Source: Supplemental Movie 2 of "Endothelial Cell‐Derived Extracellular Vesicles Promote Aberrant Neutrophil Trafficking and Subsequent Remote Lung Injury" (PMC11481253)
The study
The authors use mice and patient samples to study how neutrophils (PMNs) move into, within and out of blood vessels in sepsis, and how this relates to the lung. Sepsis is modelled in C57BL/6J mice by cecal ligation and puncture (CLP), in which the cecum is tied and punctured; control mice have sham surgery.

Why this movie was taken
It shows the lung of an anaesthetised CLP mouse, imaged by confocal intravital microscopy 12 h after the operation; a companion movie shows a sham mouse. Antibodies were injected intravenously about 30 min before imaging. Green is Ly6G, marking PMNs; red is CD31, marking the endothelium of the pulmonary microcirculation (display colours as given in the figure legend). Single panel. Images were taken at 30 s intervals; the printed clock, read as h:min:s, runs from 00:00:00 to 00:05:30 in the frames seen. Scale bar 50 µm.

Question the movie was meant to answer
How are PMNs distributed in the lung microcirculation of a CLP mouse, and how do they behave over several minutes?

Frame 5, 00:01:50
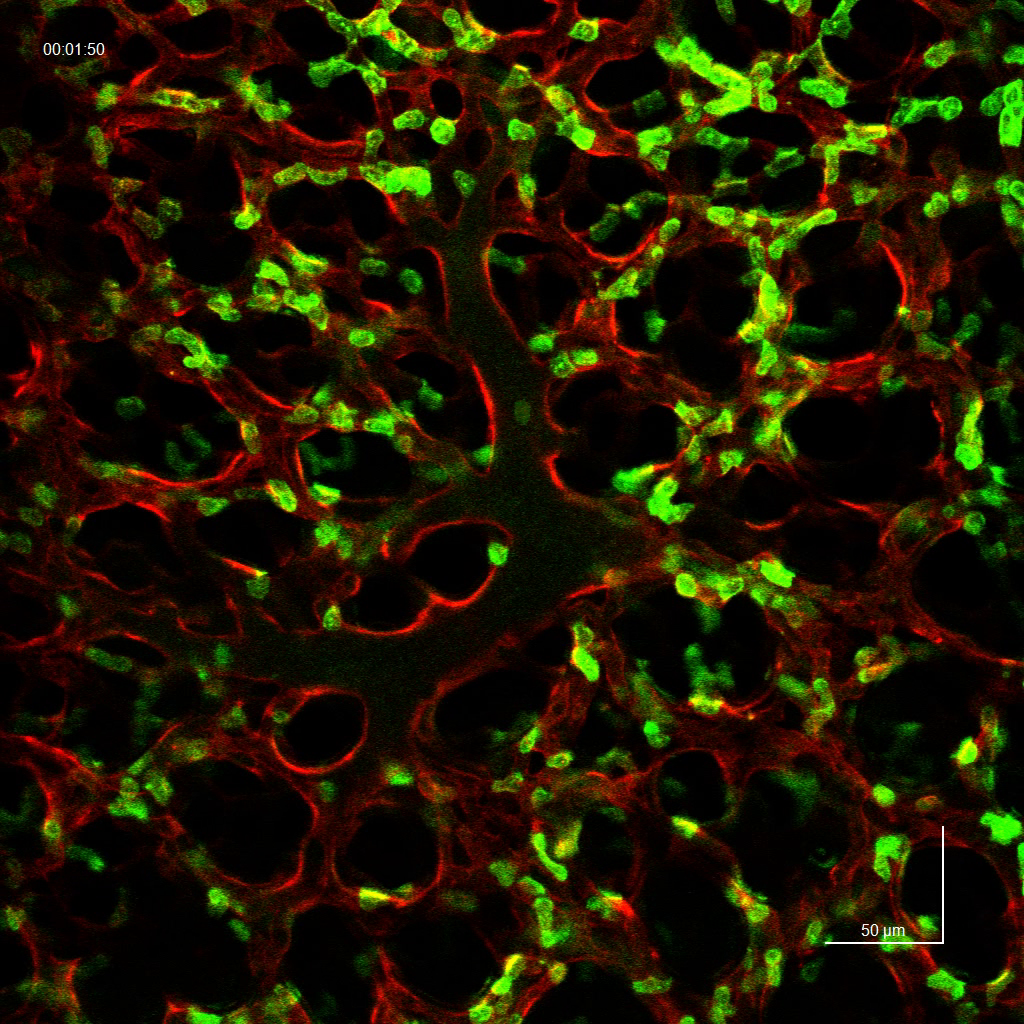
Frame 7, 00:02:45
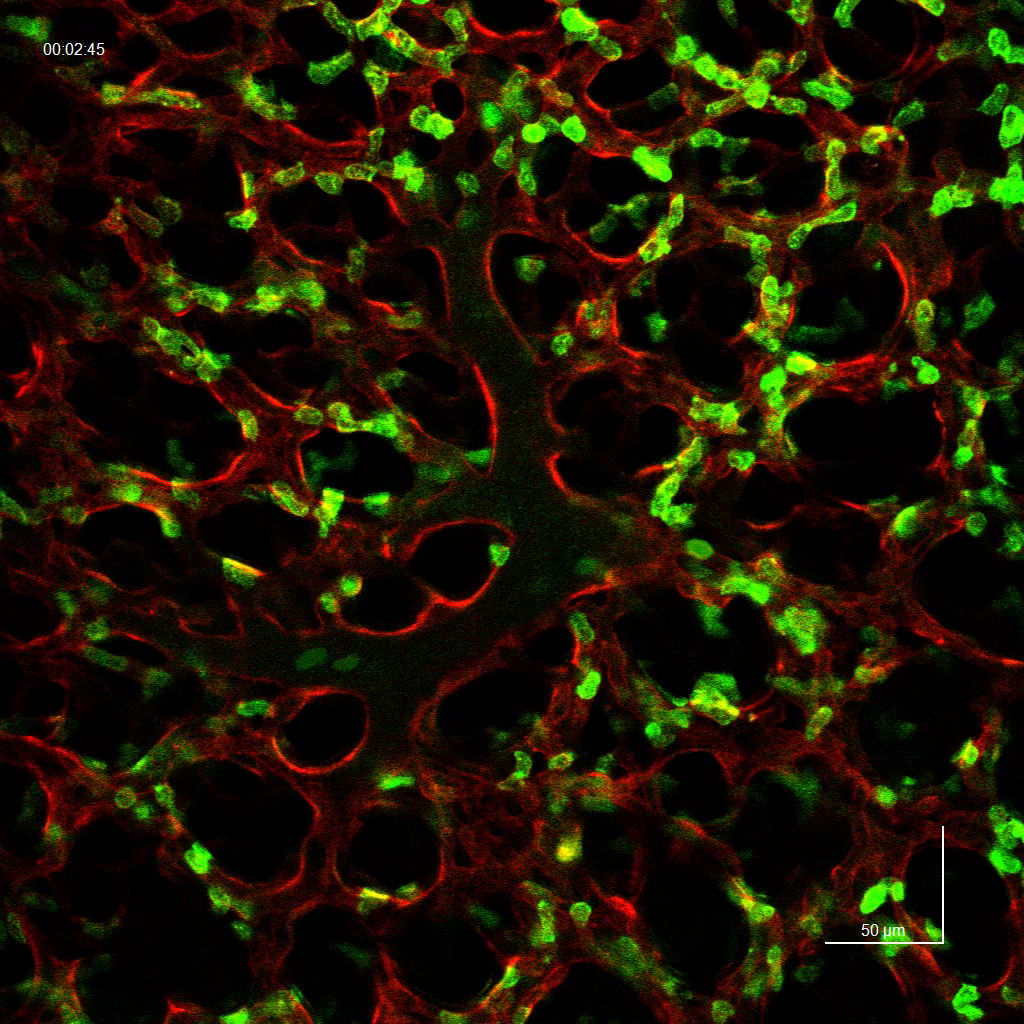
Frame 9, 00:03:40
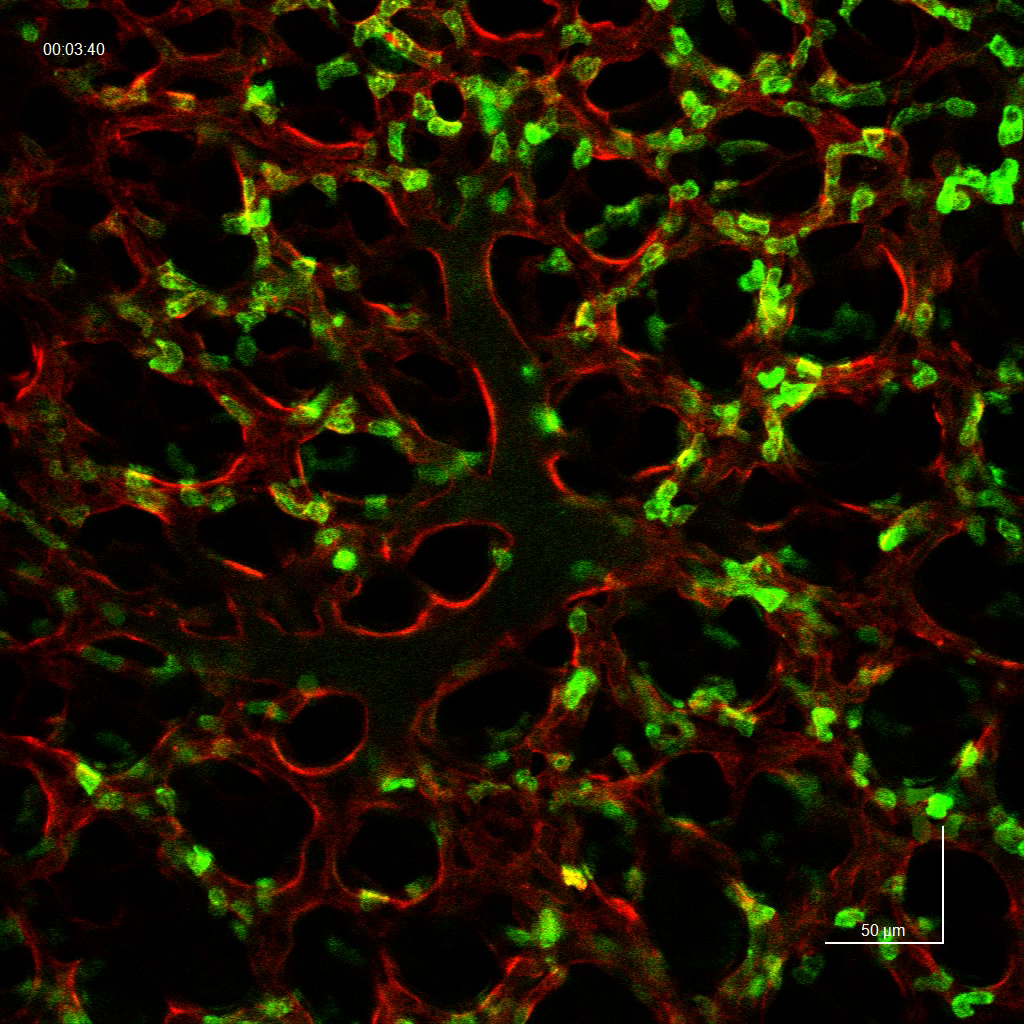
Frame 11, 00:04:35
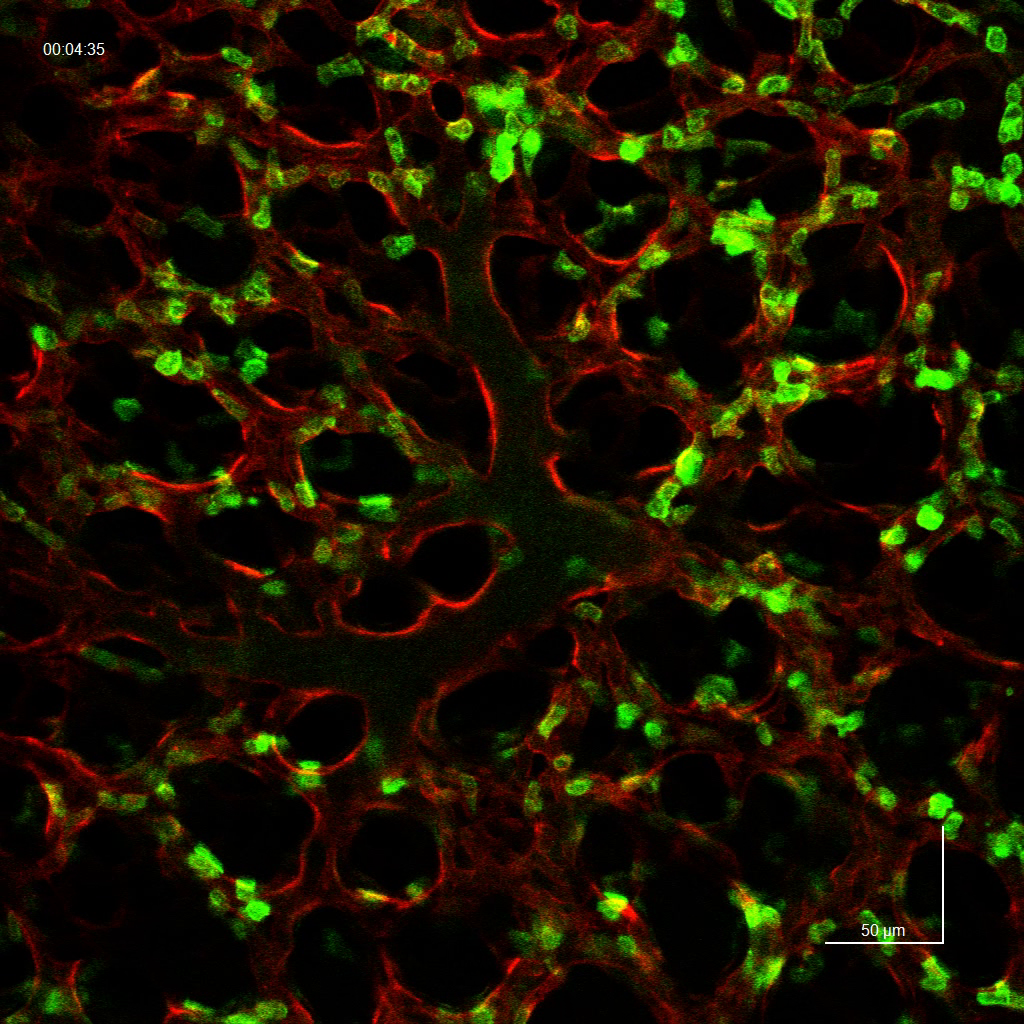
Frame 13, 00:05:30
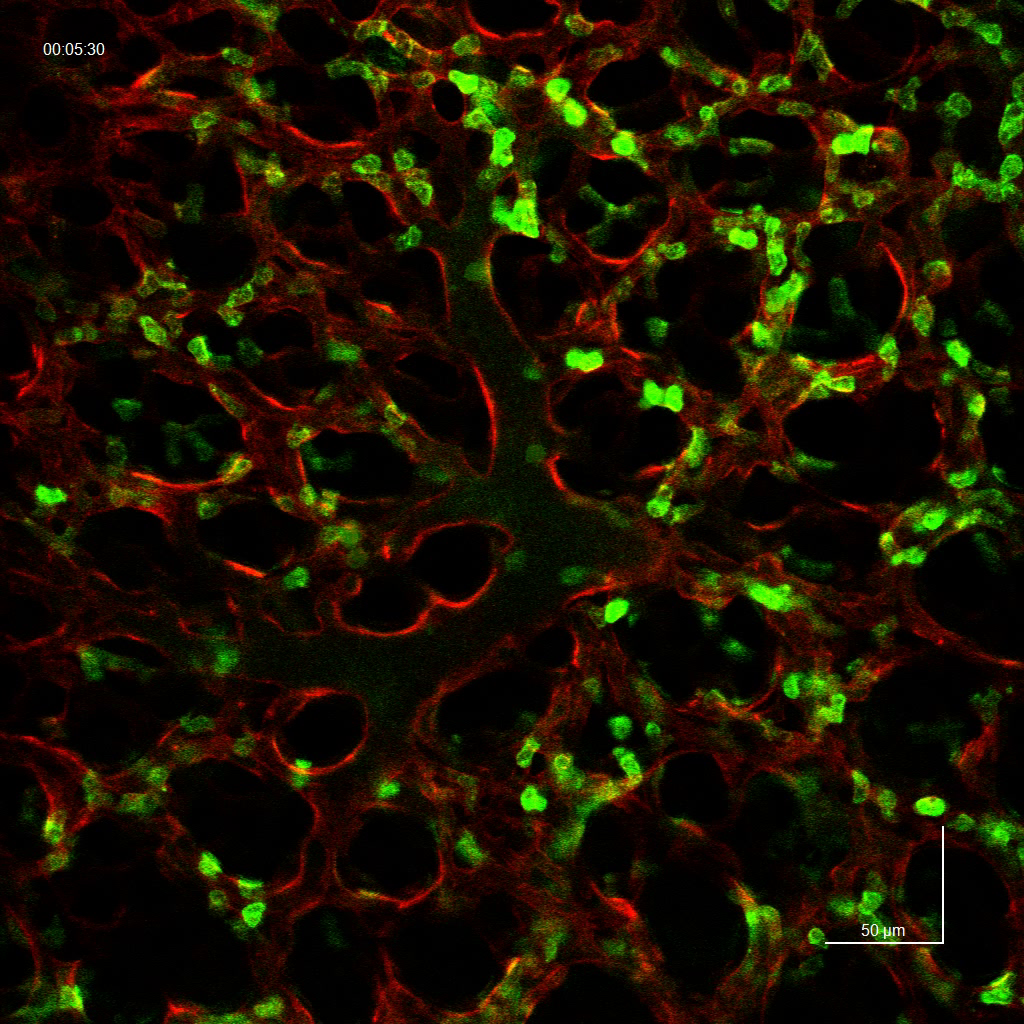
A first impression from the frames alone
PMNs build up at the vessel-to-capillary junction only in the second half. Seen: this junction is lightly occupied early, gains bright PMNs from frame 7, becomes a dense aggregate by frames 10-11 and then stretches into a looser file with a bright cluster nearby. My notes put the rise in local Ly6G coverage at about twofold, against a falling overall signal. Faint PMNs are also seen in the adjoining lumen around frames 7-8. Inference: if the vessel is an arteriole, a lead cell may be jamming a capillary entrance and diverting flow; if a venule, cells are collecting at an outlet. A stiff PMN, a platelet-bound cell or an unlabelled leukocyte could head the queue.

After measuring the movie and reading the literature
White blood cells briefly bunch at vessel mouth
At one place in one septic mouse lung, neutrophil coverage roughly doubled where a wide vessel meets the capillary mesh while the rest of the view emptied, and the bunch was breaking up by the end; whether it slowed blood flow was not tested.

What could not be tested comes first: the movie carries no flow, platelet or other leukocyte signal, so neither a jam nor diverted flow can be shown or excluded.

In septic lung, neutrophils crowd the capillary mesh and pass narrow mouths between it and wider vessels. At 1 of 1 junction described by the first reader, the build-up is real. Ly6G coverage averages 0.24 in frames 1-6 and 0.45 in frames 9-13, and none of 90 separate windows rises as much. Meanwhile labelled area across the field halves with near-constant brightness of isolated cells, so bleaching does not explain it. The junction was already occupied in frames 1-3, and the wider box gains only about five cell areas.

A focus shift is not the likeliest cause: drift is small and the same pillars persist through frame 11. But some first arrivals are blurred and local red structure changes more in the last two steps, so depth may contribute.

The aggregate peaks as one 3077-pixel blob in frame 11 and is in pieces by frame 12, with a new cluster nearer the vessel; frames 11 and 13 share only 0.30 of their mask. It is therefore short-lived. Two measurements go the other way. Successive-frame overlap is at or above the tile median in 6 of 7 late steps, above the usual range once, although crowding itself raises overlap. And discs in the adjoining limb, probably passing cells, appear in frames 8, 12 and 13 but in none of frames 9-11, as a brief hold-up would give; they are missing in frames 1-7 too, so this is weak. I infer transient congestion (65%), with a temporary plug at 18% and focus at 14%. Vessel type is open.

It was not seen again at this size: 0 of 6 other vessel-end windows here, and 0 of 2 other movies, sham giving a minor blip.

Figure 2C and the text use the movie for PMN number; the passages and supplement searched do not describe this event. The nearest paper opened shows minutes-scale PMN-platelet aggregates occluding lung microvessels after smoke and flu. Entrapment in septic lung capillaries is known through a review, its original being closed to me. What remains is one brief instance at a vessel mouth. Video-rate imaging with a plasma dye and platelet label over many junctions would decide between outlet queue and inlet plug.

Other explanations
1. A temporary plug (stiff lead cell or PMN-platelet aggregate) that obstructs and diverts flow: about 18%. For: dense 3077 px blob in frame 11, step 9-10 overlap above the tile range, no upper-limb discs in frames 9-11 then discs in 12-13, and published aggregates. Against: it loosens by the next frame and upper-limb discs were equally absent in frames 1-7. Lead cell, platelets and diversion: untested.
2. Focus or tissue shift as main cause: about 14%. For: blurred early arrivals, low red correlation in frames 11-13. Against: rise starts in frame 7 with the same pillars, and sharp cells are among those added.
3. Bleaching, display change or lateral drift: under 3%. Isolated-cell brightness near constant, drift small.
4. Random PMN traffic with the most striking of many sites picked: compatible with the best explanation; 0 of 90 separate windows match it, but some window must be the largest.

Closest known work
Nearest opened: PMC10906226 (passages read). Flu plus cigarette-smoke mice: PMNs gather over about 3-10 min into PMN-platelet aggregates in lung microvessels, and lost vascular dye shows occlusion. Same: minutes-scale gathering of Ly6G cells in lung microvessels. Different: platelets and plasma imaged, aggregates grow and occlude; here one bunch loosens and neither was imaged. Left as new: only the place (a wide-vessel mouth) and brevity, in one CLP mouse.
PMC7417316 (review passages read) cites Park et al. 2019 (PMC6437604, not openable): PMN entrapment in septic lung capillaries makes dead space, reduced by a Mac-1 inhibitor. Probably the closest setting; junction detail could not be compared, so even the small remainder may be in print.
PMC5214368 (Bennewitz 2017, not openable; title in a reference list): arteriolar neutrophil-platelet microemboli in sickle mice.
PMC12126238 and PMC13419584, passages read: PMNs deform, stop and resume in lung capillaries.
PMC11615809, passages read: no matching junction event.
PMC12453104, passages read: only mentions pulmonary arteriole microemboli.

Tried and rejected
Flow direction from disc shape: fits opposite directions depending on the unknown scan direction, and sham discs are mixed. Disc pairs as repeated exposures of one cell: averaging is not stated in the Methods, so no speed given. Wall cell near (600,575) shifting left over frames 6-13: crawling, not flow. Bleaching as cause of the field decline: not supported. Free exchange of cells as a shown fact: withdrawn, because overlap at the junction is at or slightly above the tile median in 6 of 7 late steps. Patency of the junction at peak density: withdrawn, upper-limb discs absent in frames 9-11. First script failed on an import. Sham frame 1 carries the last clock and closely matches frame 19 (mean difference 1.1), so it was left out of the baseline of the scan there.

